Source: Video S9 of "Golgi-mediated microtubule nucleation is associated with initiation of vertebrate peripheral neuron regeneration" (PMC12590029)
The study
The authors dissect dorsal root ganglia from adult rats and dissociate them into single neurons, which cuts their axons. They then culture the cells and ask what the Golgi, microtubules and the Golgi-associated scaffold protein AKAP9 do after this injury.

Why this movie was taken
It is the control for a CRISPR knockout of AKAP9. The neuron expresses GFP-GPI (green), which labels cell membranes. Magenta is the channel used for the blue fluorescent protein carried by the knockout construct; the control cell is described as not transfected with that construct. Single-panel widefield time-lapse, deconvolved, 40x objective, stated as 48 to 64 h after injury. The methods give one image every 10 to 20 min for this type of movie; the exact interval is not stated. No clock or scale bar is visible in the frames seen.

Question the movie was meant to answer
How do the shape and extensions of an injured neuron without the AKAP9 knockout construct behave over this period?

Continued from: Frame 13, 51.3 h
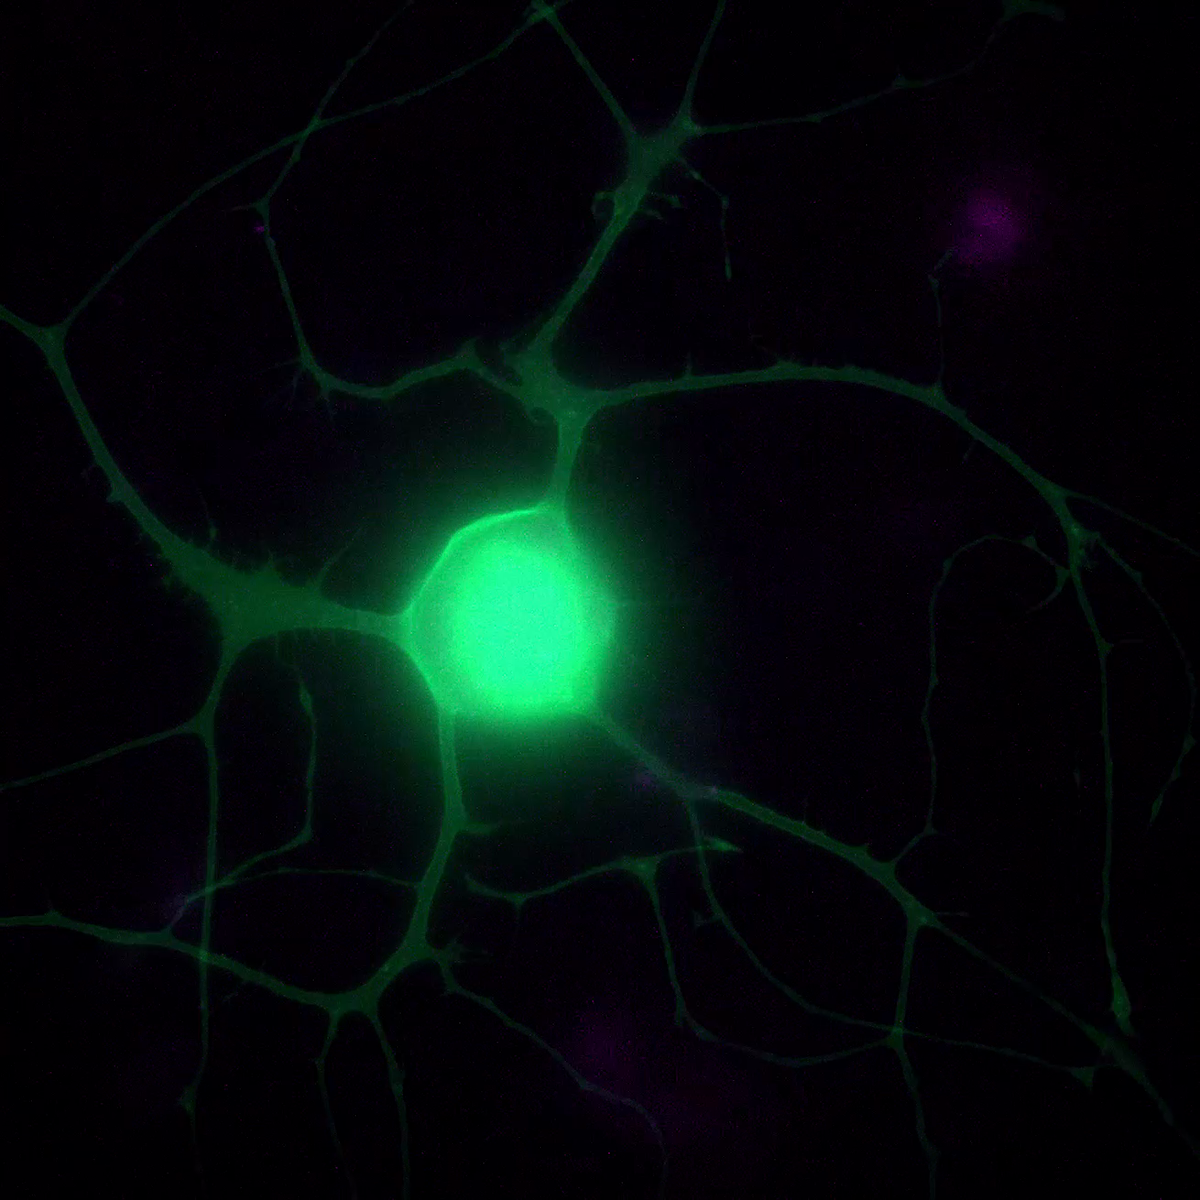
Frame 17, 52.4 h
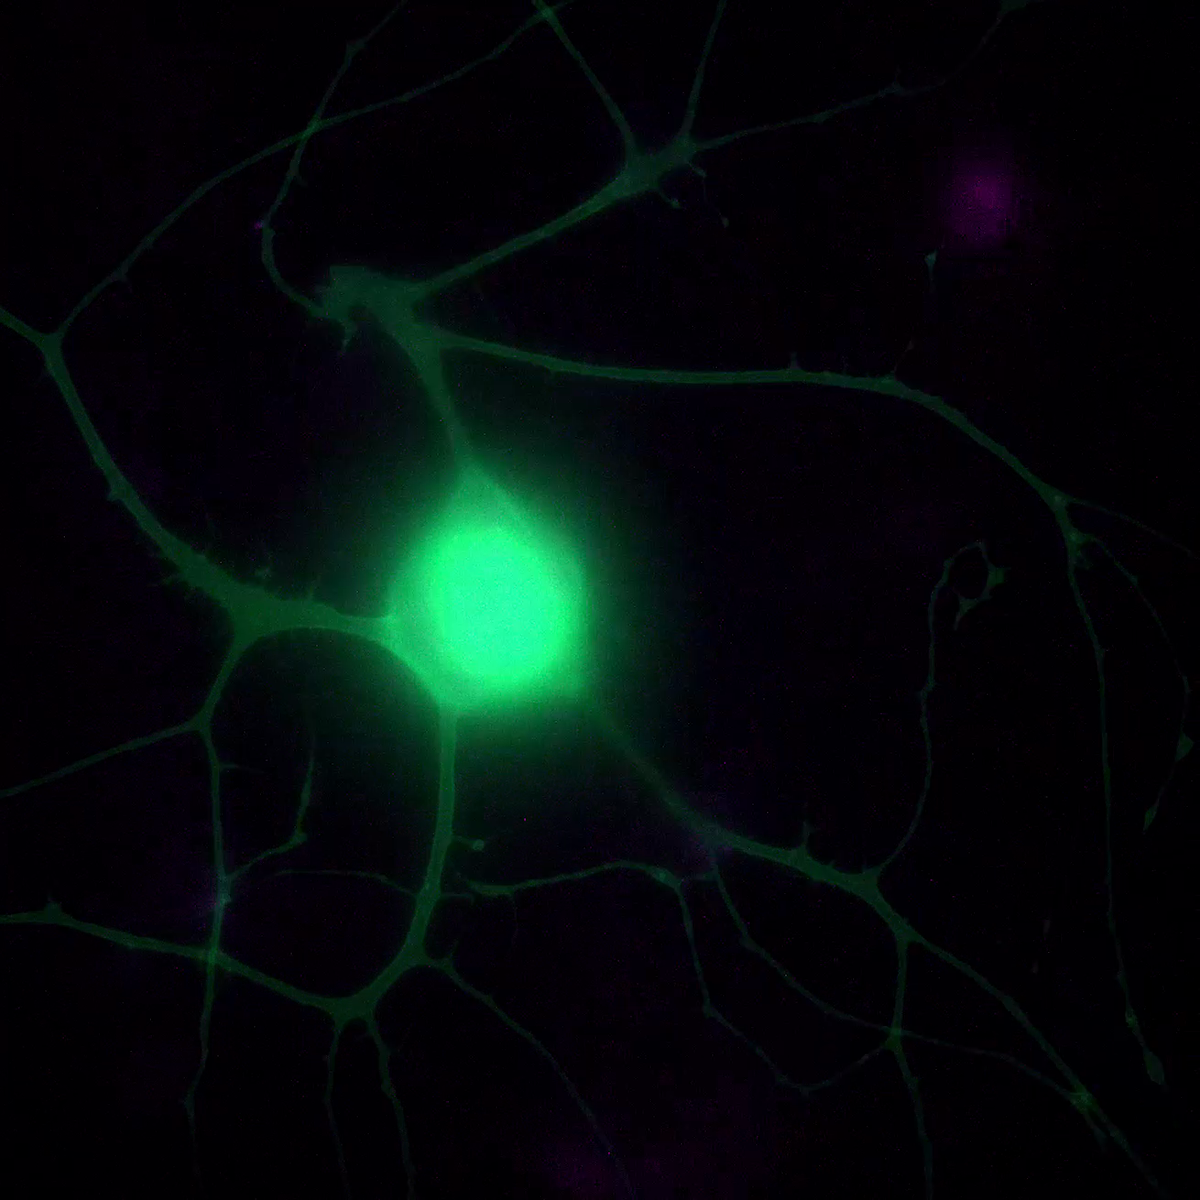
The branch point above the soma is now behaving like a growth cone and hauling its neighbours along. It spreads a flat lamella toward the second sheet's side by 51.6 h and moves about two-thirds of a soma diameter that way by 52.4 h, ending in a ragged fan. The slack branch ahead is buckled, so it is unlikely to be pulling. Actin-driven spreading with adhesion at the front is more likely, and the node takes up most of the branch's inner segment.

The neck lengthens and draws the soma into a cone, while the upper shaft and the curved neurite's inner segment also lengthen. The soma and upper shaft therefore look pulled, correcting the earlier idea that they drove the node.

Elsewhere, the ascending branch loses contact with the curved neurite and its tip curls into a loop, while the lower neurite's swollen tip keeps advancing. The second sheet slims further, becoming more shaft-like.

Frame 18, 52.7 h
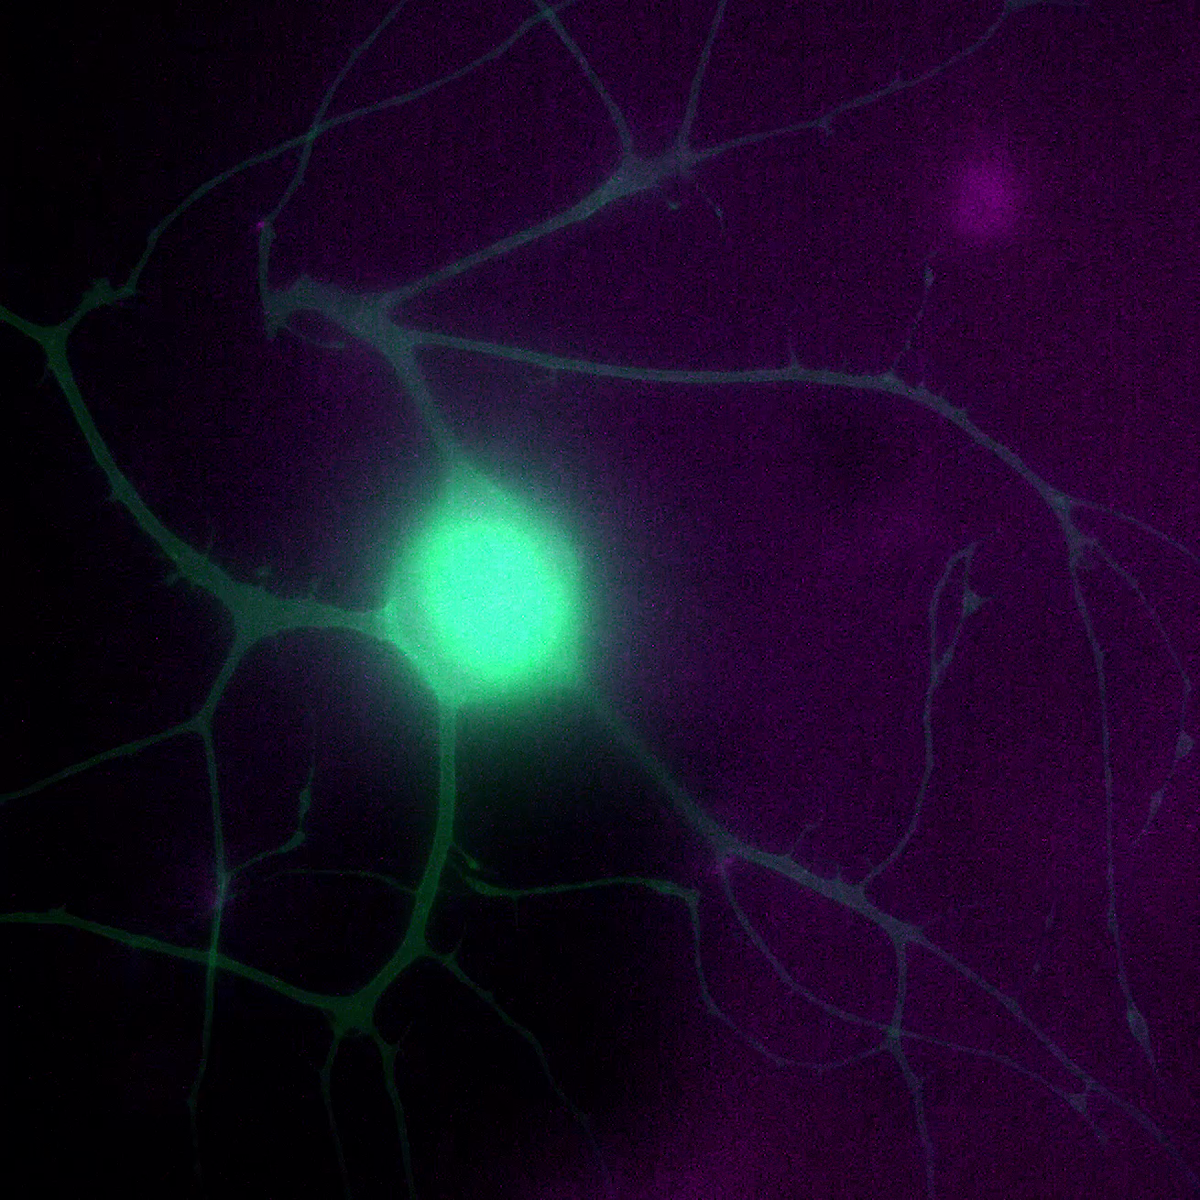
The mobile branch point above the soma keeps advancing like a growth cone. Its front gains about a third of a soma diameter toward the second sheet's side and takes up the buckled inner part of the branch ahead. What remains of that branch runs straight to its old bend, so its slack is nearly gone. The upper shaft and neck are drawn after the front, and the soma's cone tilts that way, supporting adhesion-based pulling by the node.

A smaller version may be starting at the second sheet's outer fork: a ragged, lamella-like widening appears along the base of the thin neurite, which becomes kinked beyond it. Local actin spreading is a likely cause.

The ascending branch's looped tip folds back onto its own shaft. The bridging branch's distal corners relax into a smooth curve, probably after adhesions released.

The construct channel rises diffusely across empty background as well as the cell, so it does not indicate construct expression.

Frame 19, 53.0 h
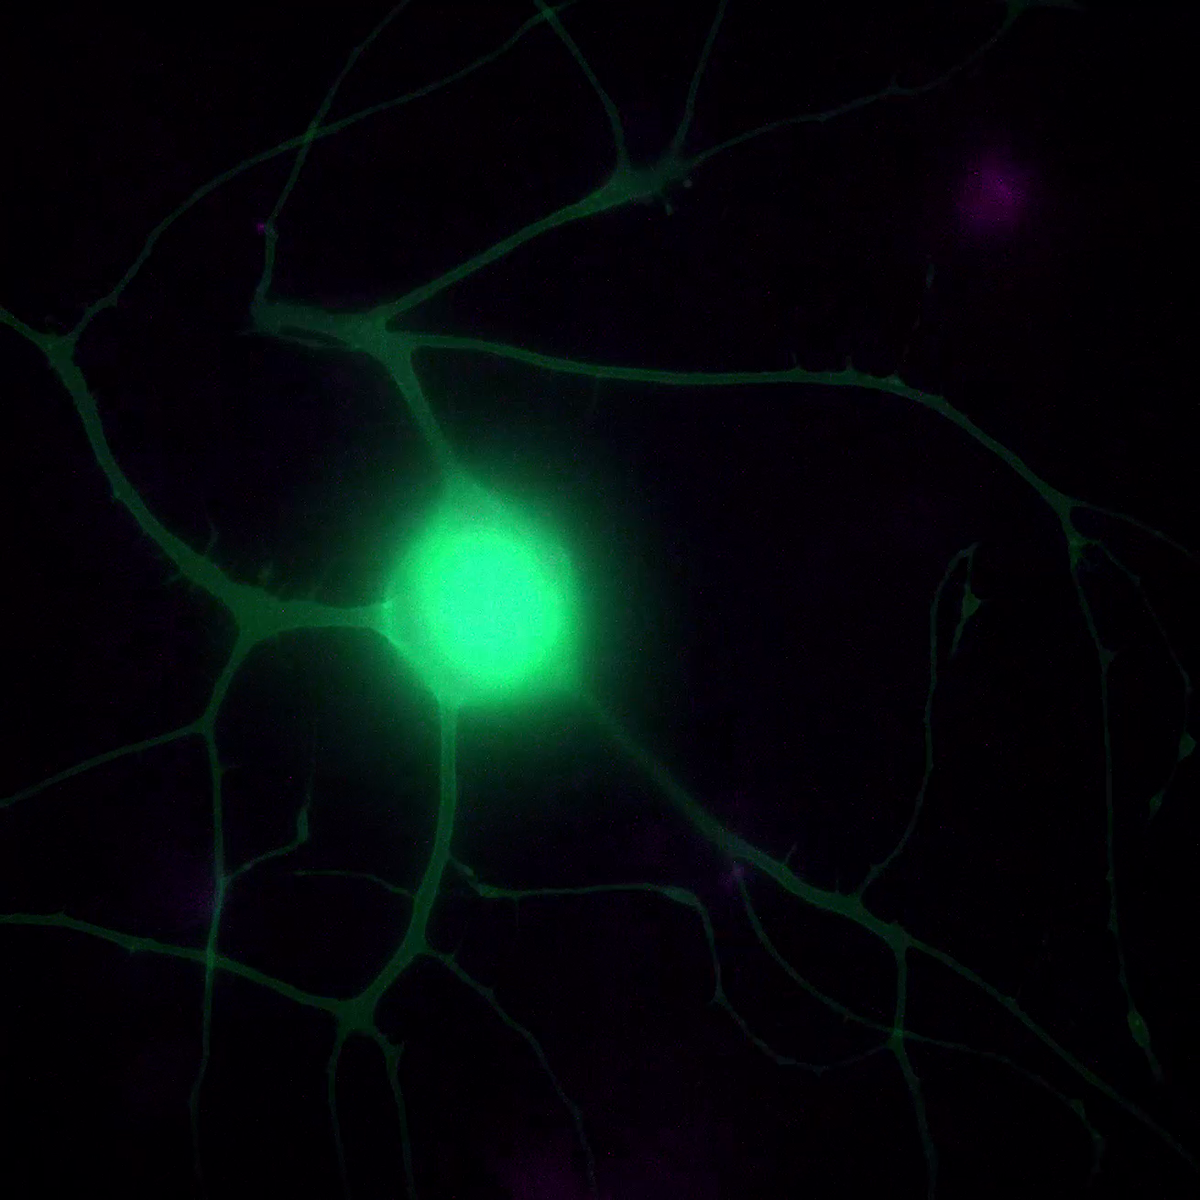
The mobile branch point above the soma has switched from spreading to consolidating. Its fan narrows into a ragged band while the front gains less than a tenth of a soma diameter. The neck and curved neurite hardly move, so traction has probably eased as the lamella's actin edges withdraw and microtubules gather into a shaft, though neither is labelled.

The second sheet's outer fork did not become a similar advancing front: its lamella-like widening collapses and the thin neurite's base straightens. The former largest sheet's remnant also slims and loses a trailing filament, probably reflecting released adhesions.

Contacts keep turning over. The ascending branch's folded tip separates from its own shaft, and the lower neurite's tip turns away from the sibling it had reached. The bridging branch shifts outward and regains a sharp bend, suggesting a new adhesion.

The construct channel falls back across the field, further evidence that its earlier rise was background.

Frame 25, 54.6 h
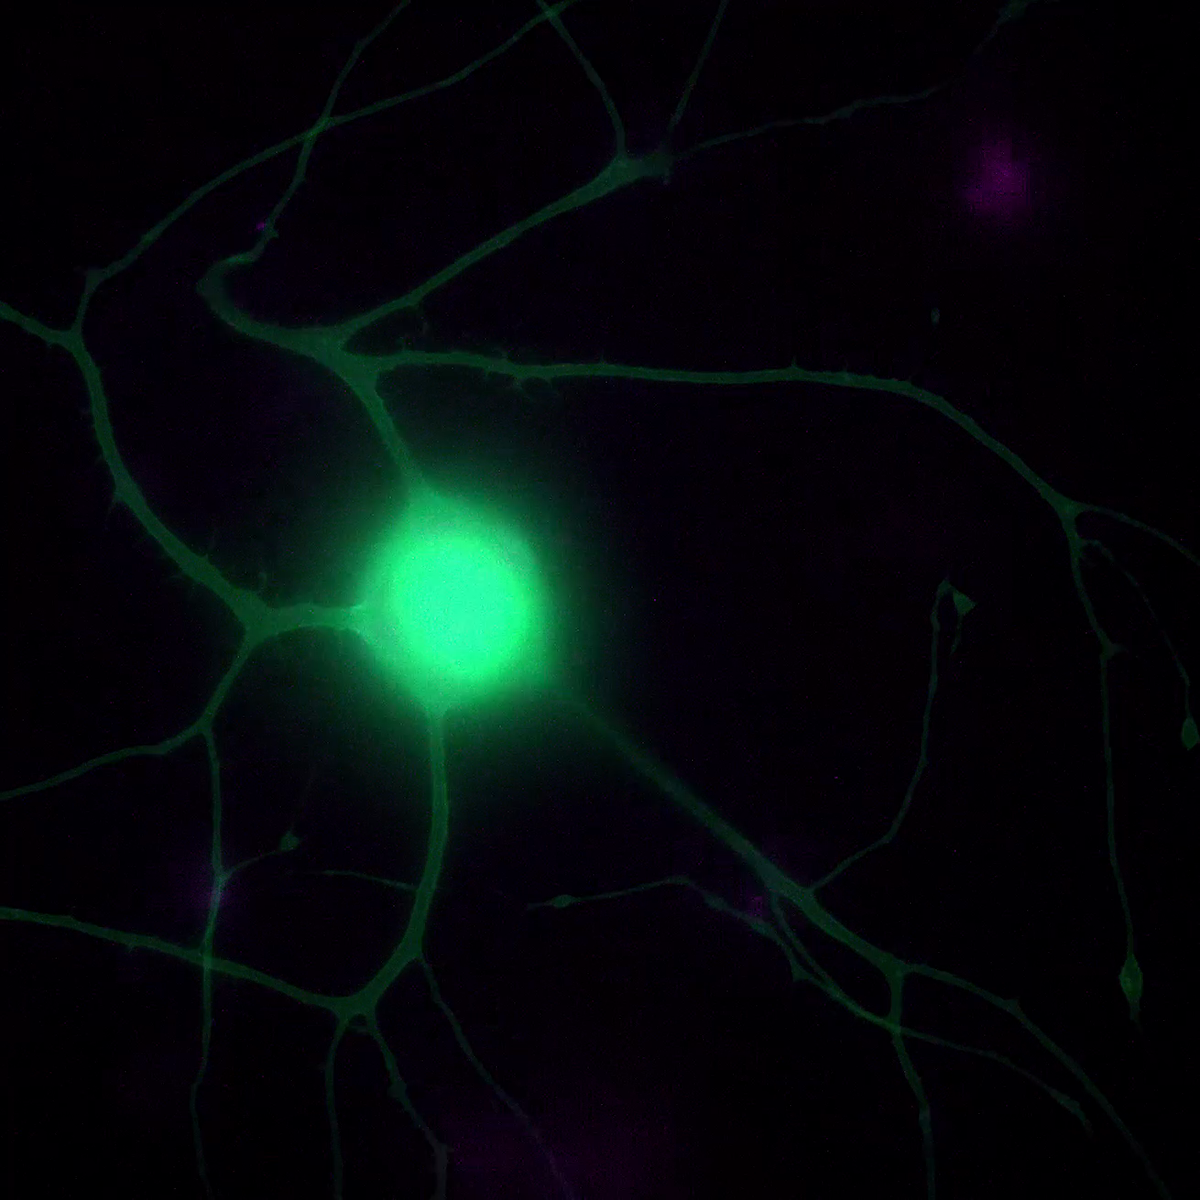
The mobile branch point above the soma is maturing into a shaft while the soma is drawn along with it. After little net progress until about 53.8 h, its front advances a third of a soma diameter, the junction behind it follows, and the ragged band becomes a smooth, curved cable. The 53.0 h easing of traction was therefore only a pause. The soma moves about a sixth of a diameter toward the second sheet, whose node stays fixed, shortening that neck and probably adding pull. The opposite process is drawn inward with its ascending branch.

The bridging branch lets go of the process below the soma by 53.2 h; its slack disappears quickly and its outer part settles beside a sibling, consistent with stored tension and released adhesion.

New spikes sprout along the curved neurite near the junction, probably actin-based filopodia, while that neurite's descending growth cone retreats by about a quarter soma diameter. Consolidation near the soma therefore does not require all tips to advance.

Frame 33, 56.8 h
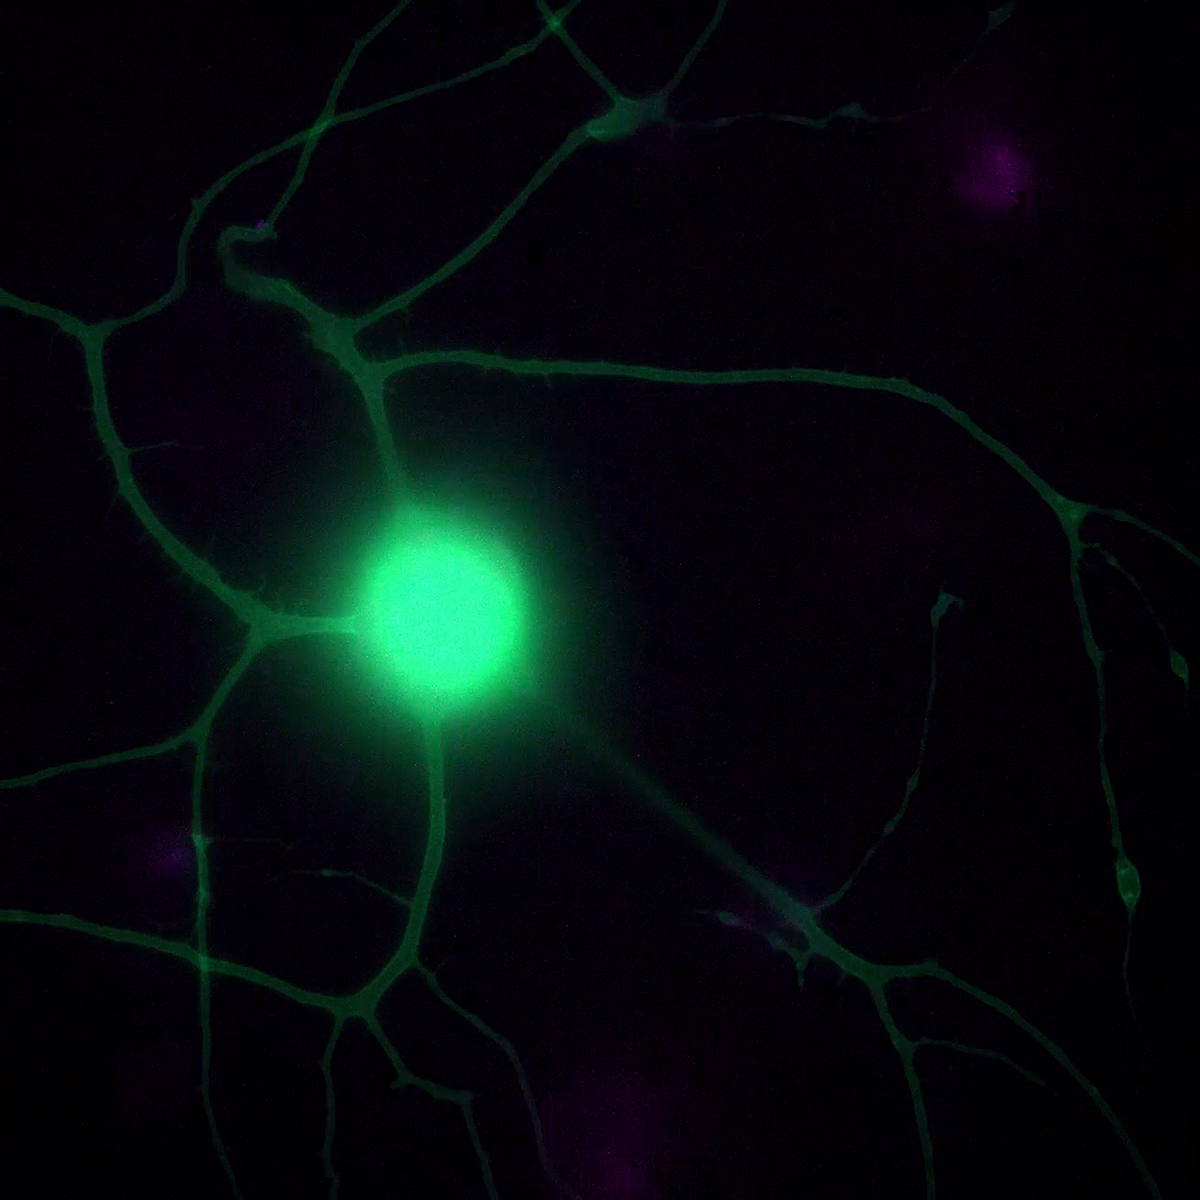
The neuron is shifting from expansion to selective pruning while its main shafts persist. The mobile branch point above the soma stops advancing: its spikes briefly widen into a lacy veil at 54.9 h, which collapses by 55.4 h. Its hooked front then comes slightly inward and the shaft behind straightens, so the earlier advance has stalled, probably through reduced adhesion or renewed tension.

The former largest sheet's remnant now takes over as a moving node. Over the interval it thickens and shifts about a quarter of a soma diameter outward, lengthening the shaft behind, consistent with local actin-driven traction.

Tips lose ground elsewhere. The curved neurite's descending growth cone retreats by a little under half a soma diameter, leaving a fine thread that is probably still attached. A long side branch of the opposite process, pointing toward the process below the soma, loses most of one diameter, and its neighbour also retracts. The second sheet's node stays anchored as the soma drifts slightly closer, but its outer fork moves inward and the thin neurite bends sharply beyond it.

